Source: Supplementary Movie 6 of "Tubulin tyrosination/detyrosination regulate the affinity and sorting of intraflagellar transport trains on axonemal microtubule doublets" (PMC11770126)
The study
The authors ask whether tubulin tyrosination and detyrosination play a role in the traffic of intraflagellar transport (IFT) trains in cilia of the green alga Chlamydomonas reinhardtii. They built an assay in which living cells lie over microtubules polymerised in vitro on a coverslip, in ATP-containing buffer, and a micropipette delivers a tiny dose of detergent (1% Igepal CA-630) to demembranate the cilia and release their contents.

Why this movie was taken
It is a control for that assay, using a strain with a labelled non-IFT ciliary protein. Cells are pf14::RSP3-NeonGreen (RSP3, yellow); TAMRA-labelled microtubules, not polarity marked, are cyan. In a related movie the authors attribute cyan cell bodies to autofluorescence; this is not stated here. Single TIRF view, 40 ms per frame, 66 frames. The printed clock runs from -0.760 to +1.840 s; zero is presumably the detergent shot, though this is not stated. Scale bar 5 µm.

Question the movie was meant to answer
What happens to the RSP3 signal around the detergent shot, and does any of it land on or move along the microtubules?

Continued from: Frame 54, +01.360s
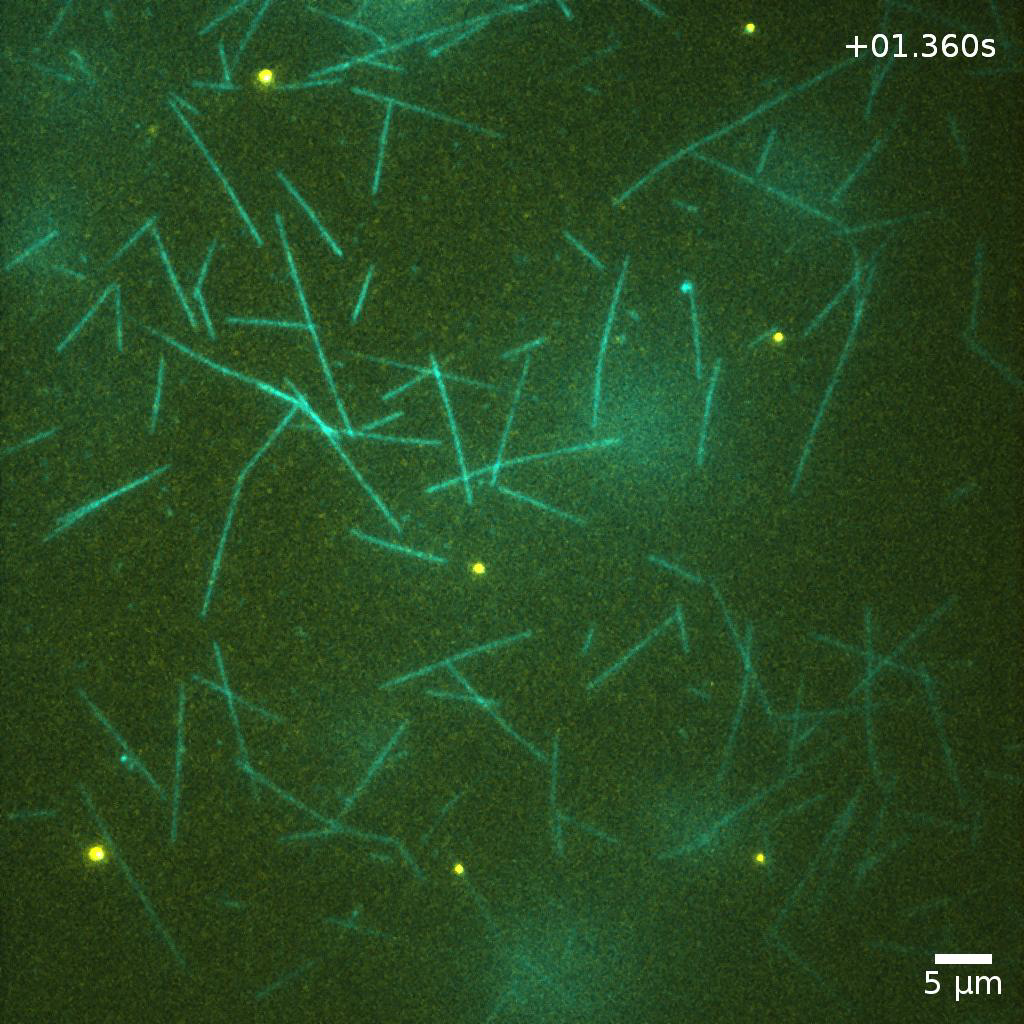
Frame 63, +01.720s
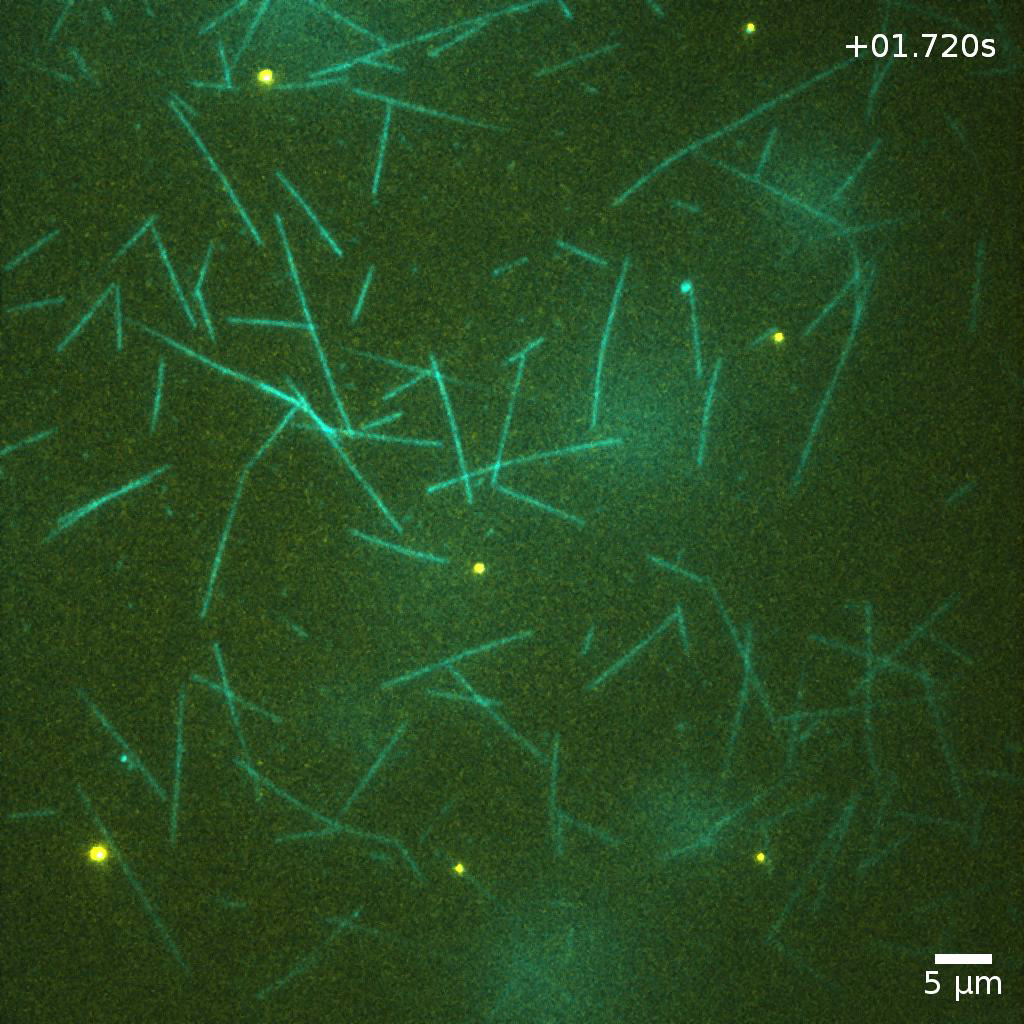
A cell near the centre probably sweeps one of its cilia across the glass, showing that RSP3 is still on an extended axoneme 1.6 s after zero. Absent at 1.56 s, a slightly curved RSP3 segment about 4 µm long appears at 1.60 s, beside the long-standing central spot and near a faint, diffuse cell body. By 1.64 s it is shorter and about 2.5 µm to one side, and by 1.68 s it is gone. That is roughly 60 µm/s, far beyond IFT, and the segment lies off the neighbouring microtubule, so this is a swinging cilium rather than released protein. Beating or being carried by flow would both fit.

The cell at the left, probably the owner of the earlier ciliary tip, fades from the surface by about 1.48 s. A few short microtubules settle on the glass without RSP3, and the persistent RSP3 spots stay essentially in place. The microtubules still gain no RSP3 tracks, as expected if the spoke protein remains anchored, though demembranation is still not directly shown.

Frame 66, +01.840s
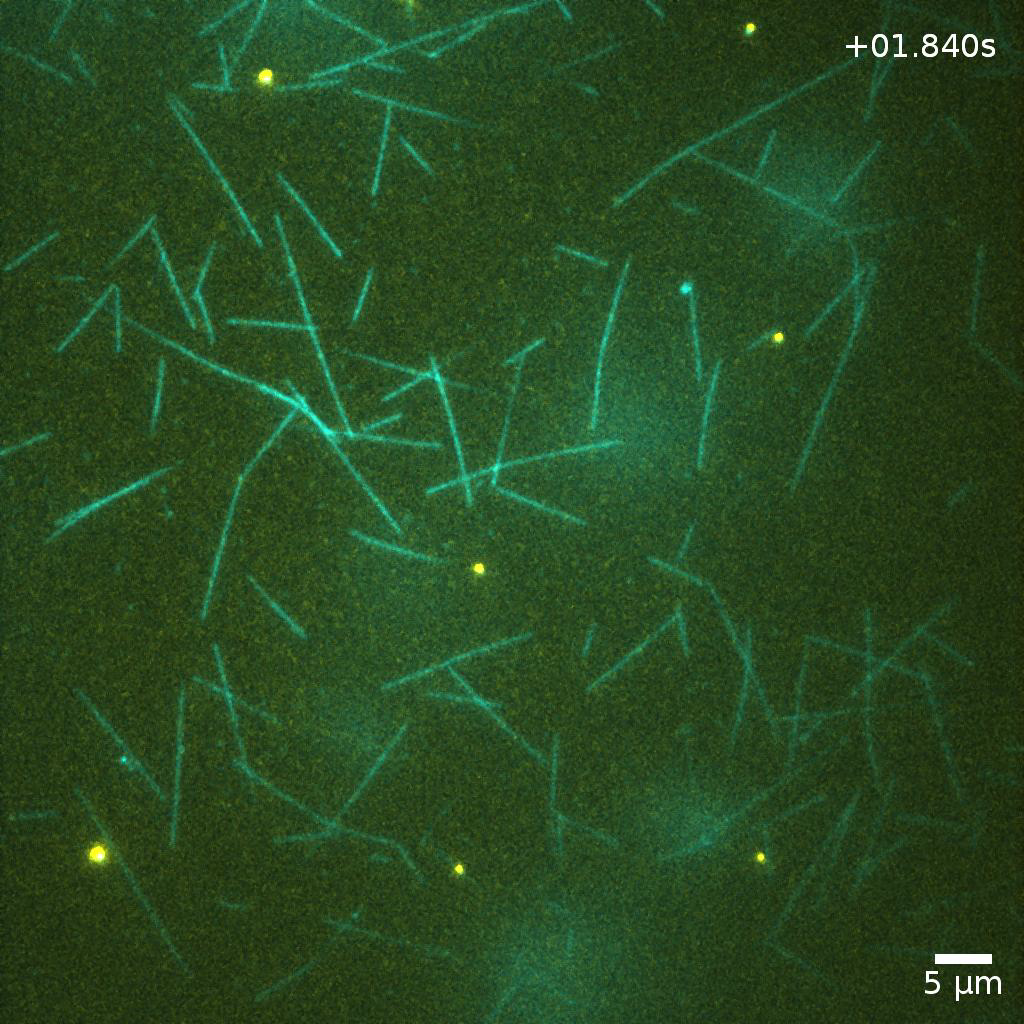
RSP3 has still not spread along the microtubules as the movie ends, consistent with a spoke protein that stays on its axoneme. The seven persistent RSP3 spots hold their places to within 0.1 µm. The central one has stayed put throughout the 2.6 s of the movie, when typical IFT transport would have carried it roughly 5 µm.

A small RSP3 signal appears at the top edge beside a diffuse cell body only in the last frame. It is probably a ciliary tip touching down, but it cannot be followed.

The microtubules themselves keep settling. One, left of centre, lengthens from about 2 to 7 µm within 80 ms, far too fast for tubulin polymerisation, so a filament attached at one end is lying down on the glass. It carries no RSP3.

The control therefore shows no general spill of ciliary protein decorating the lattice. Its limits are that few axonemes remain near the glass, membrane removal is never seen, and observation lasts under 2 s after zero.

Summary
RSP3 anchors radial spokes to the axoneme, so it should stay behind when detergent removes the ciliary membrane, whereas IFT trains could escape onto nearby microtubules. From -0.76 s to just before zero, most cilia adhere to the glass with RSP3 along much of their length. The circle shown from -0.48 to -0.04 s flags the detergent shot, so zero marks roughly its end. One cell is already beating before the shot and leaves during it, suggesting that tagged RSP3 supports beating in the paralysed pf14 background. From 0 to 0.08 s the central and lower cilia leave the glass, and most upper ones follow by 0.28 s. Loss of membrane adhesion, flow and active beating could all contribute. RSP3-bearing segments return briefly at 0.40–0.56, 1.04–1.24 and 1.60–1.64 s, and one axoneme stays at the top edge until about 0.92 s, so at least some axonemes keep their spokes. At 1.84 s, seven compact spots remain, six of them present since -0.76 s.

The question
RSP3 largely disappears from the surface just after zero, mainly because whole cilia appear to leave it, and no RSP3 visibly walks along a microtubule. The frames from 0 to 0.28 s show the departure; those at 0.64, 1.36 and 1.84 s show bare microtubules beside stationary spots. The only spot missing at the start arrives among the lower cells at -0.04 s, with a microtubule attached that lands with it; it then stays at that microtubule's end, so it is a landing without transport and not clear evidence of release.

Such movement would have been detectable: in the authors' companion IFT46 movie, recorded at the same frame interval, several particles travel at about 1–3 µm/s within 1.8 s of zero, and the same tracking finds none here.

The answer is partial. Absence of decoration is clear for this field, but demembranation is never seen, few axonemes stay close enough to shed protein, and observation is short. RSP3 can itself ride IFT trains, mainly in growing cilia (PMC8789290), so the control shows that the spoke-bound pool does not move, not that RSP3 never could.

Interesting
First, ciliary contact fails within about 0.3 s, lower cells before upper ones. Ciliary membrane glycoproteins govern adhesion to surfaces (PMC7759384), though the part played by FMG-1B is disputed, since cells without FMG1 adhere more strongly (PMC12021028). In the companion movie of FMG1b, the membrane label disperses from about 0.3 to 2 s after zero and leaves beaded traces on the glass, so detergent may free the axoneme from membrane that stays stuck. Pipette flow is an equally good explanation. I am confident of the order, not the cause. A detergent-free puff with a membrane marker would test it.

Second, an RSP3-bearing segment moves at roughly 60 µm/s at 1.60–1.64 s. It could be an ATP-reactivated, demembranated axoneme, an intact beating cilium or one carried by flow. I am moderately sure it is a cilium and unsure of its state. High-speed imaging with a membrane marker, with and without ATP or a dynein inhibitor, would separate these.

Third, six RSP3-channel spots persist from before zero to the end, and several spots sit at microtubule ends. One arrives together with its microtubule, and another vanishes at 1.36 s just after its own microtubule leaves. They could be shed axonemal fragments, aggregates, or particles from the microtubule preparation that tether filament ends. Their persistence is certain, their identity is a guess. Imaging microtubules without cells would test the last option, and co-labelling tubulin and membrane would help with the others.

